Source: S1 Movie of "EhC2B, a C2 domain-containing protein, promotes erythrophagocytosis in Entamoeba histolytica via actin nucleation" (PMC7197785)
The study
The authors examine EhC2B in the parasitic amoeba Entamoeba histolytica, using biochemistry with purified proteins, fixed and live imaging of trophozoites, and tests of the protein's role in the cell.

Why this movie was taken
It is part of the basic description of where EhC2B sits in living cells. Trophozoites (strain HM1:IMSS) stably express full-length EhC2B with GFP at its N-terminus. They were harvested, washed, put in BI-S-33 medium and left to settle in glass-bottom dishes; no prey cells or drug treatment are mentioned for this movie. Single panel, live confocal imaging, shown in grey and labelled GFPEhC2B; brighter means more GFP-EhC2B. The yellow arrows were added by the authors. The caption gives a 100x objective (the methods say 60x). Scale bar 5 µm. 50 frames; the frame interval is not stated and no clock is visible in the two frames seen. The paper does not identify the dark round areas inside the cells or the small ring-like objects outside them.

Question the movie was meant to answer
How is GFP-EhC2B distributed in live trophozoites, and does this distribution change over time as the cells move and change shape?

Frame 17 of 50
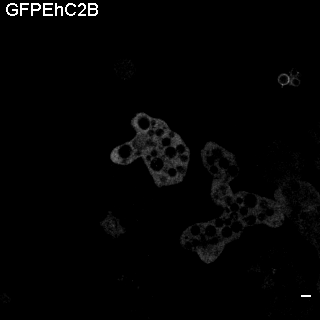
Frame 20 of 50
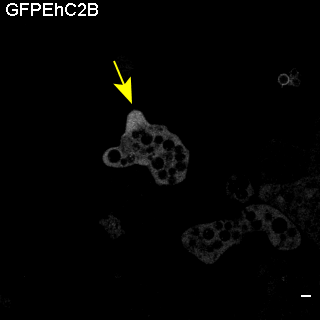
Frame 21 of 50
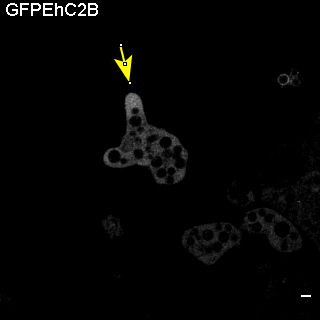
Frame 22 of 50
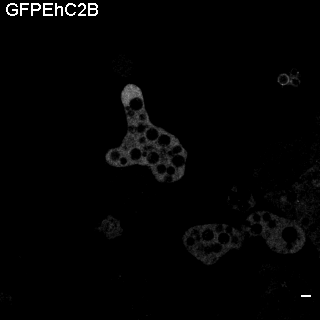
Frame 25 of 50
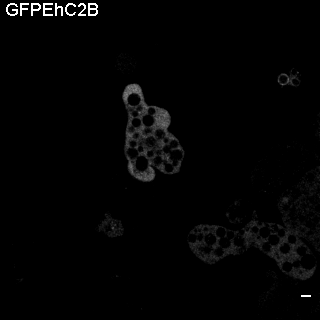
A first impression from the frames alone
A bright patch called non-extending sits almost where a lobe bursts out 3-5 frames later. Seen: in frames 19-21 a GFP-EhC2B patch lies along the concave lower flank. The earlier notes dismissed it because it did not extend, and it has mostly faded by frames 22-23. In frame 24 an enriched lobe breaks out from nearly the same place, within a few micrometres by eye. Frame 3 shows a similar patch just before the frame 5 lobe. Inference: some patches may mark a primed stretch of cortex that stays latent while another outlet takes the flow, and then fires when that outlet stalls (the main pseudopod stops around frames 22-24). The notes tested only the immediately preceding frame and so could miss delayed priming. Counter-evidence: the flank patch of frames 33-36 gives no obvious lobe there. The geometry of the notch could also explain both events without EhC2B.

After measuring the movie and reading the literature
The "waiting" patch had already bulged once
In one crawling dysentery amoeba, a bright protein patch thought to mark a spot waiting to bulge appeared as that spot moved outward into a notch, as did nearly all new patches in this cell; it then faded over about 20 seconds before a larger bulge came out of the same place.

What cannot be tested comes first: there is no live free-GFP or actin control, no perturbation and no second usable cell, so cause and mechanism are untested. Everything below is one cell.

The reader saw a GFP-EhC2B patch on the concave lower flank in frames 19-21, called it non-extending, and proposed latent cortex that fired as a lobe in frame 24. The patch and the shared site are real: flank brightness jumps from about 1.0 to 1.7 times the cytoplasm in frame 19, falls to about 1.2-1.3 by frame 23, and the lobe emerges within about 2 pixels along the edge. S7 Fig shows the same frames, 23 s apart.

But the patch did extend. At three thresholds the notch moves outward 5-7 pixels between frames 18 and 19, as the brightness appears; the edge then stands still while brightness decays. The frame 3 patch also appeared with an advance, of 10-11 pixels, and its lobe followed at once. Across frames 17-50, 19 of 21 new patches had advanced at least 3 pixels in the interval in which they appeared (16 of 17 at a stricter setting), against about 14% of the edge generally. The two exceptions gave no lobe in the frames followed. A first count of 16 of 16 used a definition that favoured advancing edge, and I replaced it.

Nor do patches predict delayed lobes: 2 of 15 (3 of 14 stricter), against 17% for random edge points, whereas immediate lobes followed 11 of 18 against 16%. Edge brightness does not correlate with advance 2-3 frames later and is negative at 4-6; concavity correlates at lags 1-4.

Against my reading: the event in question is one of those delayed hits; some brightening occurs without advance (20% of points at the loosest cut); the advancing patches of frames 33 and 34 gave no lobe; only 19 bright, concave, stationary points exist, so the reader's exact class is barely sampled; concavity as the cause of the second lobe is inferred from a correlation.

The authors already report transient enrichment with forming and dissolving protrusions. Preference for concave flanks (PMC5532237) and about 20 s of pseudopod memory (PMC7877599) are known in other amoeboid cells. What is left is one reuse of a notch, which chance could give. A residual EhC2B strip that biases the site is possible but not shown.

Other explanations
1. Latent primed cortex marked by EhC2B, firing when the main outlet stalls (~0.07). For: same site, residual 1.2-1.4x strip, main pseudopod had slowed. Against: patch was an advancing edge; delayed lobes 2 of 15 or 3 of 14, no more than random 17%. Not excluded for this one event.
2. Positional memory of a recent protrusion, ~20 s (~0.15; compatible with the best explanation). For: 23 s interval; recent advance predicts new advance at lags 1-3 (rho 0.53, 0.27, 0.14). Against: 0.00 at lag 4, -0.16 at lag 5; delayed count at chance.
3. Chance (~0.25 for the coincidence of site). Lobe base about 27 of 312 px; random rate at lags 3-6 is 17%. Not excluded.
4. Geometry alone: favoured but not shown. Flank at the 65th-89th concavity percentile in frames 19-23.
5. Vacuole-free volume or thickness instead of EhC2B enrichment: cannot be separated without a volume marker; does not change the timing result.

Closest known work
Nearest: PMC7197785 (opened): same cell and same frames; reports enrichment with forming and dissolving protrusions. Left over: 19 of 21 patches timed to an advance, and one reuse of a notch after 23 s.
PMC7877599 (opened): amoeboid cells keep a ~20 s memory of the last pseudopod's position through SCAR/WAVE, and often start a new pseudopod where an earlier one stopped. Close to the reader's idea; Dictyostelium and others, not Entamoeba or EhC2B.
PMC5532237 (opened): Dictyostelium blebs prefer concave edges, including pseudopod flanks; different organism, no EhC2B.
PMC10217974 (opened): introduction mentions pseudorandom blebbing then pseudopods in Entamoeba, citing Maugis 2010, which the search did not find.
PMC7465517: search abstract only.

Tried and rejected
Three early segmentations failed at edge vacuoles, arrows or the neighbouring cell; the one of a check was used for frames 17-50, with a cut-in at frame 26. Two scripts crashed (a check in full, a check in part). The first patch count (16 of 16, 13 of 13) was replaced because its neighbourhood rule favoured advancing edge and it kept frame 26 and a double-counted frame 45 patch; the nearest-point count omits the steps into frames 26-27 and found 2 exceptions. Frames 1-16 excluded from lag and patch counts because the neighbour merges with the cell; frame 3 measured by column edges only.

